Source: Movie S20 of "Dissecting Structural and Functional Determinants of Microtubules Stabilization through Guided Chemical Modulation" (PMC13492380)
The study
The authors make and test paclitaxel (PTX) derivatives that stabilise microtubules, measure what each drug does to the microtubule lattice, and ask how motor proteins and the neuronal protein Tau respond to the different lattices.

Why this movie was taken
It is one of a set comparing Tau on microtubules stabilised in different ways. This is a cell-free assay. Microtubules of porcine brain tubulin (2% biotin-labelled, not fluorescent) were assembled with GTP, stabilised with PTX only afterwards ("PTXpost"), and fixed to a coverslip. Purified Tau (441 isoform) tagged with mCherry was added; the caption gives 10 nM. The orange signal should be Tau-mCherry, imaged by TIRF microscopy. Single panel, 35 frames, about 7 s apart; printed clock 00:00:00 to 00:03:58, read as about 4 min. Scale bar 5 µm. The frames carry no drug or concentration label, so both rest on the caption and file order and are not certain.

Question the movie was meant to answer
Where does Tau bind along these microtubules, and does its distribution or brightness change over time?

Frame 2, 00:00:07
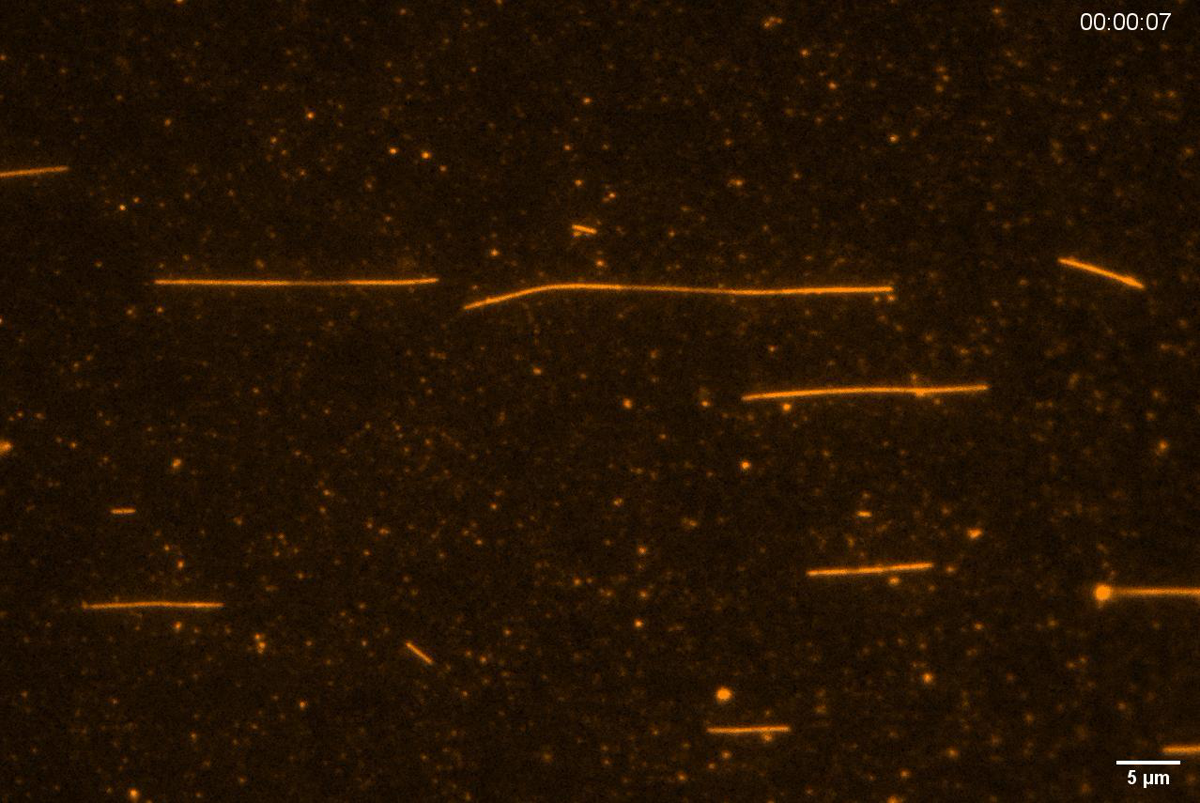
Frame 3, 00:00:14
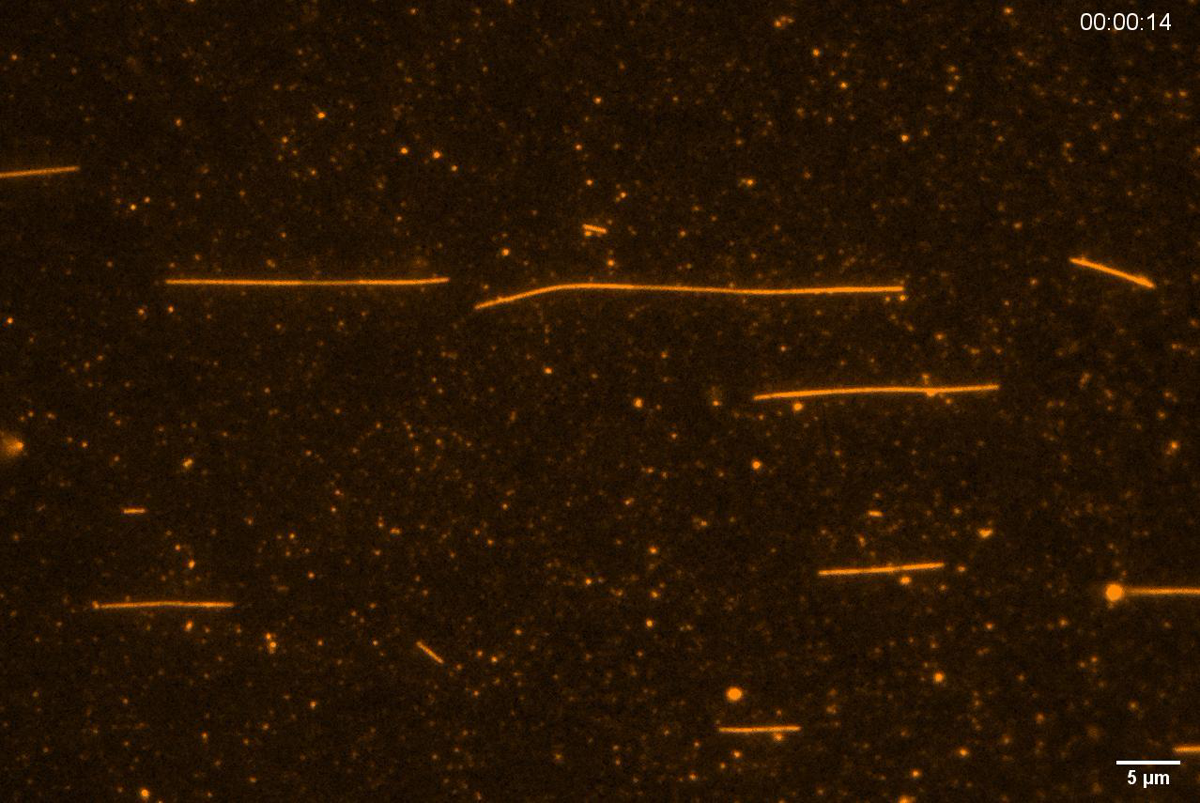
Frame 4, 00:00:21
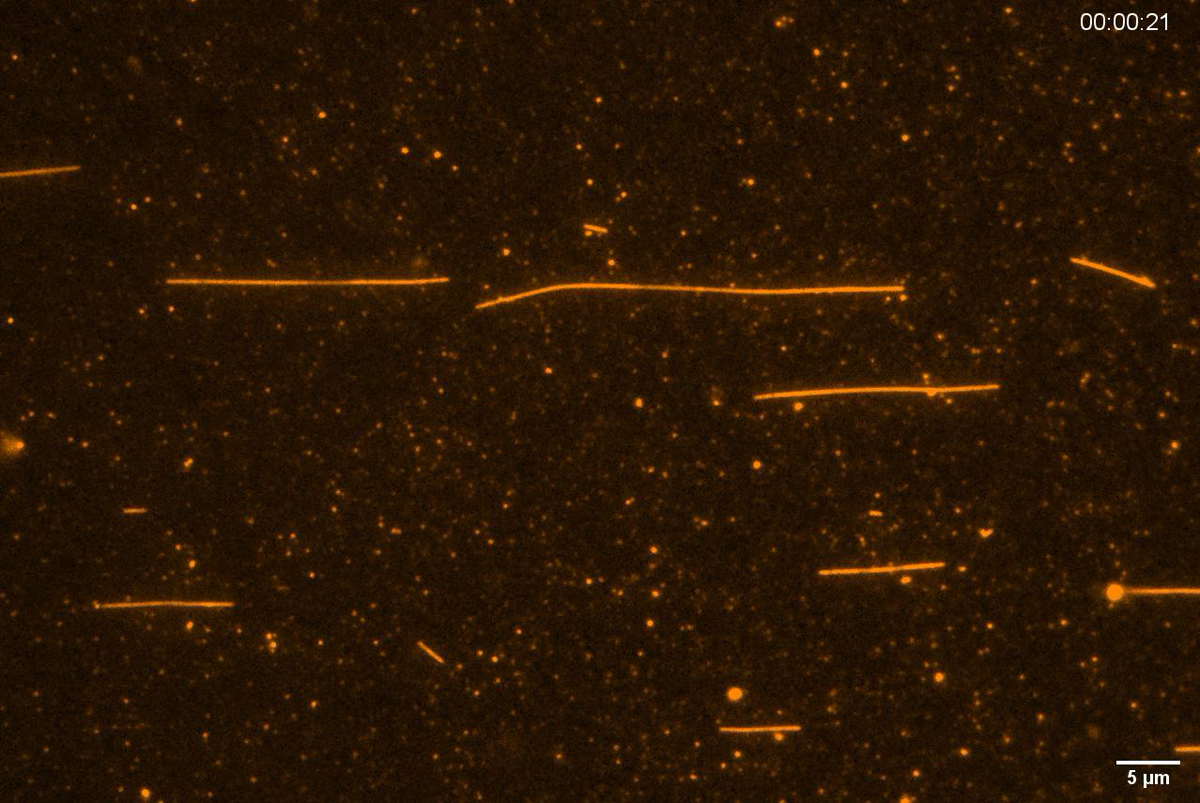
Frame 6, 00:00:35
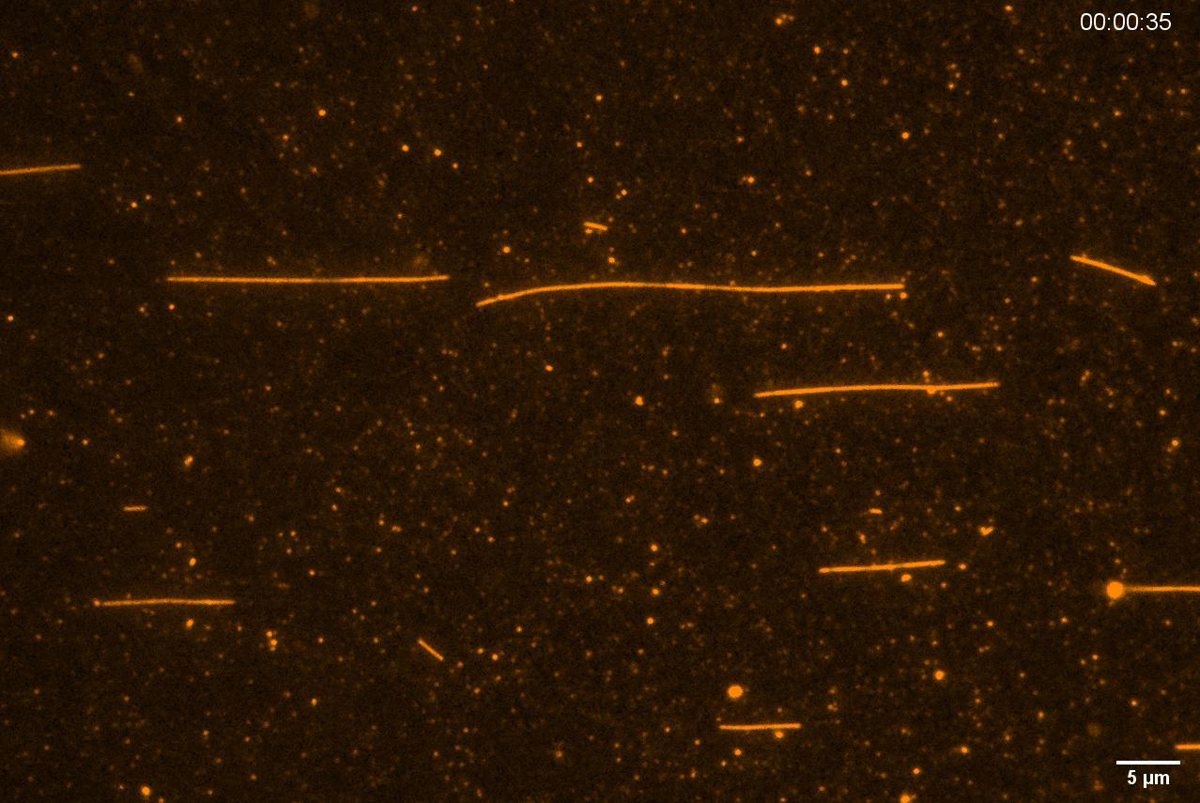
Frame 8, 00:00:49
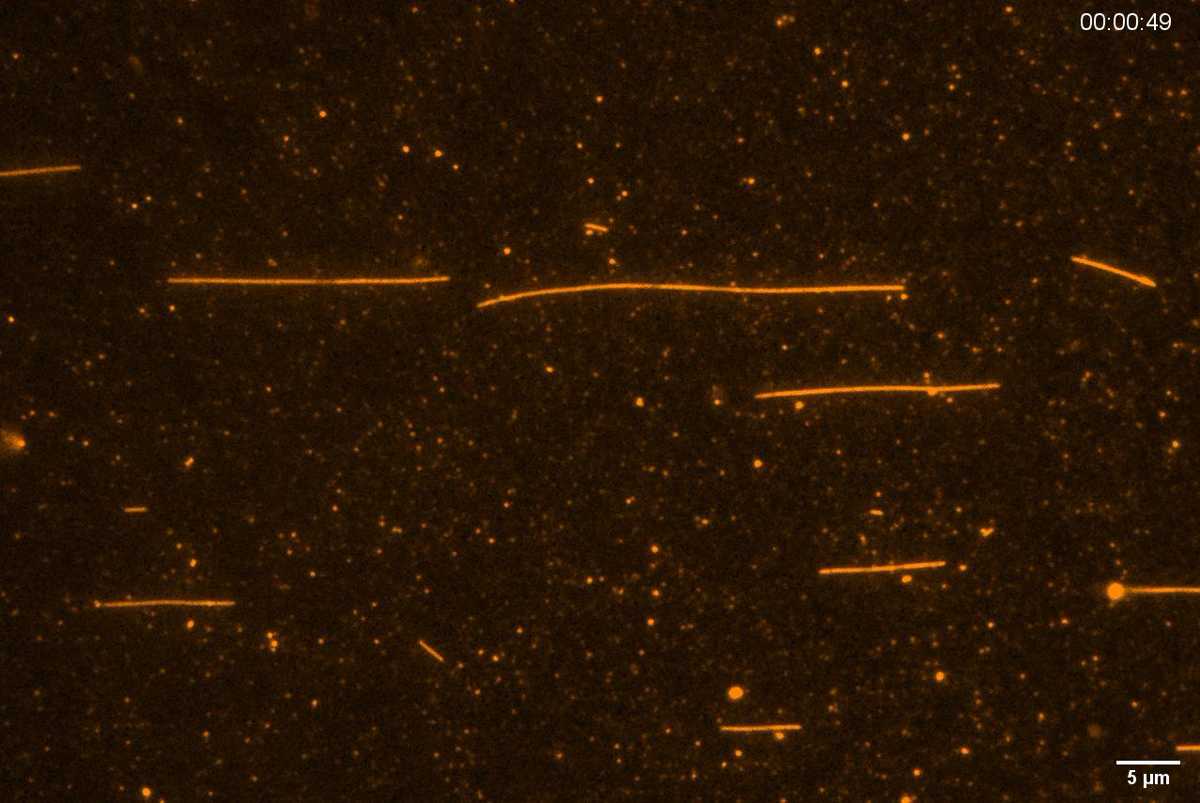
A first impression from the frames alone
A new dense Tau patch starts away from existing edges and grows very unequally in its two directions. Seen: a small denser spot at 00:21 becomes nearly 3 µm by 00:35. One edge advances about 2.4 µm (roughly 170 nm/s) and the other barely moves, while edges on the 22 µm filament average 25 to 40 nm/s. Inference: growth may depend on microtubule polarity or on local lattice state, or further nuclei may have formed ahead of the fast edge and merged unseen between 7 s frames.

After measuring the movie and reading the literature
New Tau patch spreads quickly in one direction
A new dense patch of the protein Tau on one microtubule spread about 2.3 micrometres to one side in 14 seconds while its other edge stayed still; this is one fast event (1 of 646 measured edge steps), slower one-sided growth was seen in 5 of 12 other hand-picked patches, and its cause is untested.

Three tests that would settle the cause could not be run: faster imaging, polarity-marked microtubules, and the reflection channel. A fourth was run and went against a simple local explanation: on 9 filaments, stretches that already held more thin Tau were not crossed faster; in 7 of 9 they were crossed more slowly. The cause is therefore open.

The observation itself holds. Tau coats microtubules thinly or as dense 'envelopes' that grow from their edges. A new envelope, 0.66 µm wide at 00:21, is 3.0 µm wide at 00:35. Its left edge covers 2.33 µm in 14 s (167 nm/s); its right edge stays within about 2 px until 00:42. This is 1 of 646 overlapping edge steps at 150 nm/s or more. The fastest other edge reached 74. But only 48 steps followed the rise in Tau, and the 22 µm filament also reached 68-74 then, so the contrast is nearer twofold than the reader's four to seven.

The movie is not what its caption says. si_022 shows the same microtubules from bare; its last frame matches frame 1 here (r = 0.92). Envelopes are present at frame 1 and background triples by frame 2. It is thus the second, higher-dose recording in Methods. All 5 opened files contradict the supplied captions and fit alphabetical order, making this S27 (40 nM, compound 1b) by inference.

Of 13 hand-picked patches free of merging, 6 grew one-sidedly, 3 on both sides, and 4 hardly at all. Two filaments had two one-sided patches. On one the directions agree, as polarity would predict; on the other they oppose, over 6-9 frames, and one pinned edge later moved. Polarity as the only rule is disfavoured on that single filament, which might itself be two joined microtubules.

For this patch alone, the fast stretch had held more Tau earlier, and the edge paused where that ended. A weak bump ahead of the edge at 00:14 and 00:21 keeps merging nuclei alive. I put ordinary growth with unknown local variation at 0.5, merging at 0.33 and polarity at 0.12.

The source text reports envelope growth by covered length, without comparing edges. Its figures could not be viewed, so they may show more. The nearest opened paper, PMC13128492, has growth and shrinkage only at boundaries; founding papers were not read. What is left is one fast event, a modest set of one-sided patches, and a movie-numbering error.

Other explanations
(1) Unseen merging of nuclei in the fast stretch, about 0.33. Needs imaging faster than 7 s; cannot be run. For: a low threshold shows a separate weak bump at 676-689 px in frame 4 and 674-691 in frame 3; the burst is an outlier. Against: sharp fronts in frames 5 and 6; signal ahead at 673-685 px did not rise from frame 4 to 5 (231 to 217).
(2) Polarity, about 0.12. Needs polarity-marked microtubules; cannot be run. Only 2 filaments had two one-sided patches. On 1 of 2 they agree (34 µm: 777 and 700 both leftward, for). On 1 of 2 they oppose (22 µm: 200, left 3, right 24 nm/s; 254, left 23, right 0; against). That opposition rests on 6-9 frames, the pinned right edge at 254 later moved, and an end-to-end join of two microtubules is not excluded.
(3) Display, drift or focus artefact, under 0.03. Measured after registration, thresholds agree.
(4) Overlapping second microtubule or height change in the bright stretch, small. Explains static brightness, not a moving front. Reflection channel absent, not testable.

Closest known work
Nearest opened: PMC13128492, Tau envelopes that grow and shrink only at their boundaries. Left as new: one fast one-sided event and opposite early biases on one filament; the passages found there do not compare the two edges.
PMC13492380 (opened): the source; envelope growth on these lattices, no edge comparison in the text read.
PMC13619133 (opened): envelopes on taxol but not GMPCPP lattices, linked to compaction; no edge direction in the passages found.
PMC13714281 (opened): phosphorylation and envelopes, turnover kymographs; no edge-growth asymmetry in the passages found.
PMC6713733 (listed, not opened): model of Tau on stabilised microtubules.
Siahaan 2019 and 2022 and Tan 2019, cited in PMC13619133, did not appear in the searches and were not read; an earlier report is not excluded.

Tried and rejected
Earlier Tau density as a predictor of edge speed: 0 of 9 filaments clearly in the expected direction, 7 of 9 the other way; 'x016 c' gave -0.50 but is a noisy, mostly uncoated filament and was left out. Polarity as sole rule: contradicted on 1 of 2 filaments, supported on the other. Three patch speeds in a check (34 µm 602 left 184, 19 µm 834 right 89, si_016 d 969 left 43) are merges and were discarded. First kymographs were distorted by the frame 2 stage jump and redone. si_024, opened as the expected partner, is a cell movie.

